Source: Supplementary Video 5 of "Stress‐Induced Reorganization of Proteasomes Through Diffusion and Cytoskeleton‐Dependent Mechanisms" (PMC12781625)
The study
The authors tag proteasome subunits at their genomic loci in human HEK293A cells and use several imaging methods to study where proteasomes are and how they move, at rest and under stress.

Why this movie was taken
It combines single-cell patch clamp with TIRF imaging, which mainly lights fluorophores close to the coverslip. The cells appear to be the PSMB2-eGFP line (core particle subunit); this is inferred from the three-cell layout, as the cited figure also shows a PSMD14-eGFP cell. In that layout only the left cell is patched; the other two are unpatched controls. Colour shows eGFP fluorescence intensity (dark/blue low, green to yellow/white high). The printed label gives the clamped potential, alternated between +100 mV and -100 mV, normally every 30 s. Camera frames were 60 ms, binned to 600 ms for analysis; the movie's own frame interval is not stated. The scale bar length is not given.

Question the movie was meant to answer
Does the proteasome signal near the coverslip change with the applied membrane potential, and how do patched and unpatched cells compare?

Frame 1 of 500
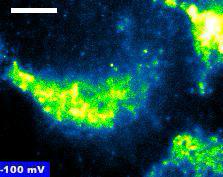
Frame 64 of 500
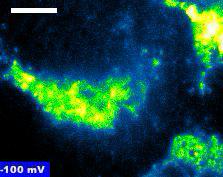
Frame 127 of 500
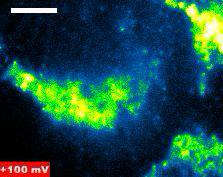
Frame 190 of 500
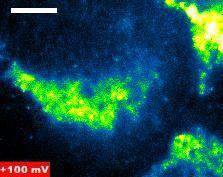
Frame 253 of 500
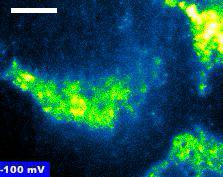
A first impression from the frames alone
A proteasome-carrying process at the tip is visible at -100 mV and withdrawn at sustained +100 mV, while an unclamped neighbour's process stays put. Sampled frames show the process or its beads at 43, 100, 214-243, 286-300 and 428-500. It is largely missing at 172-200 and 328-400. It reacts within about 10-20 frames, sooner than the whole-cell signal, so two processes with different speeds may be at work. The upper neighbour's slender beaded process remains through both voltages, which argues against focus as the cause. Possible causes are voltage-dependent membrane tension, ion entry acting on actin, or a fringe that lifts off the glass. The beads may be cytosol-filled swellings or carried proteasome assemblies.

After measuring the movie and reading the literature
Thin cell process vanishes at positive clamp voltage
In one voltage-clamped human cell, a thin beaded process beside the patch pipette disappeared from the near-glass image around both switches to +100 mV and returned after both switches to -100 mV, but the effect faded within a short distance of the pipette, so it may be a local pipette effect rather than a response to membrane voltage.

The cause is untested: a membrane dye, a second cell and a pipette placed away from a process would be needed, and none is available. What follows rests on one process in one cell, over four switches.

The first reader's observation holds. The patched cell's left tip bears a slender beaded process. Measured in every frame, it is low in both +100 mV phases and raised in all three -100 mV phases (29, 14, 40, 11, 49), and all four switches move it the same way. It is the strongest switch-locked step in the field apart from the label; the effect weakens when the switch times are shifted and is gone by -15 or +25 frames.

Some results speak against a simple reading. At -100 mV the process flickers, counting as visible in 45%, 66% and 94% of frames in the three phases. Near frame 301 its bright bead had gone by frame 298, before the label changed. Only the fainter stem went after it.

Two speeds are likely: process and tip lag the label by 2-4 frames, while the body is best fitted with a 64-frame lag, like the slow trace in Fig 3C. The body fit is weak in amplitude.

The unpatched neighbour's process does not follow voltage, nor do neighbour edges. That excludes focus and drift, but not a pipette-side cause, since the neighbour has no pipette. Fig 3A marks the patch point inside this very tip. Among dim pixels the fast step is 17% within 12 pixels of the mark, 5.5% at 20-30, and about nil beyond 45, so display saturation does not explain the decay. A clamped cell of this size should be at nearly one potential, so decay from the pipette suggests that current, flow or pull at its mouth matters more than voltage itself. This is inference, and the tip is also the cell's thinnest edge.

Whether the process retracts, lifts or empties cannot be told without a membrane marker.

The paper does not report it and says no morphological changes were noticed, although the process lies inside its outlined region. None of three other patch movies repeats it: the USP21 control has many thin spikes and none responds, but their patch positions are unknown. The nearest opened paper links depolarization to protrusion in neutrophils, the opposite sign.

My judgement: a real, voltage-locked event at one patch pole, most likely a local pipette-side effect (about 0.55), and a caution that the paper's outlined intensity includes a moving edge.

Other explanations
1) Voltage-sensitive protrusion (membrane tension, or ion or calcium entry acting on actin; no calcium buffer is listed in the pipette solution): about 0.2. For: 4 of 4 switches; filopodium-like flicker at -100. Against: only the patch pole responds.
2) Contents only: charged proteasomes pushed from or drawn to the pipette mouth while the process stays attached: about 0.15. For: sign fits negatively charged particles (inference). Against: tip brightness changes by some 10-17%, the process almost wholly.
3) Chance flicker of a filopodium: about 0.07. For: low visibility for much of the first -100 phase; bright bead lost before the label changed at 301; only four switches. Against: shifted-switch test.
4) Focus, drift, bleaching or display: under 0.03. Against: neighbours and registration unchanged, steps alternate, decay survives colour calibration. Bleach correction raises background slowly, not in steps.

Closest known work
Nearest opened: PMC12629209 (passages): in zebrafish neutrophils focal optogenetic depolarization triggers protrusions and global hyperpolarization stalls migration. Same link of voltage and protrusion, but opposite sign, different cell, no pipette. PMC3616121 (passages): water flux through AQP9 induces filopodia in HEK-293; supports flow as a cause, no voltage. PMC12781625 (source, opened): same cell, whole-cell signal only. Prestin papers such as PMC10699807 (search abstracts only): voltage-driven shape change by a motor protein. Left as new: fast, voltage-locked loss and return of a process at the patch pole of one HEK293A cell. Ten searches of the open collection found no such report; older closed papers could not be checked.

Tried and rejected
Lateral drift. Focus or field-wide steps. Fig 3C timing as the true schedule. Chance alignment. Display saturation as the source of the decay. Thin-edge response in Videos 6 and 7. Video 8 tip as a repeat. My earlier statement that beads fade in place at the 301 switch is withdrawn as evidence: the bright bead was gone by frame 298. First registration attempt failed on an argument, rerun in a check.

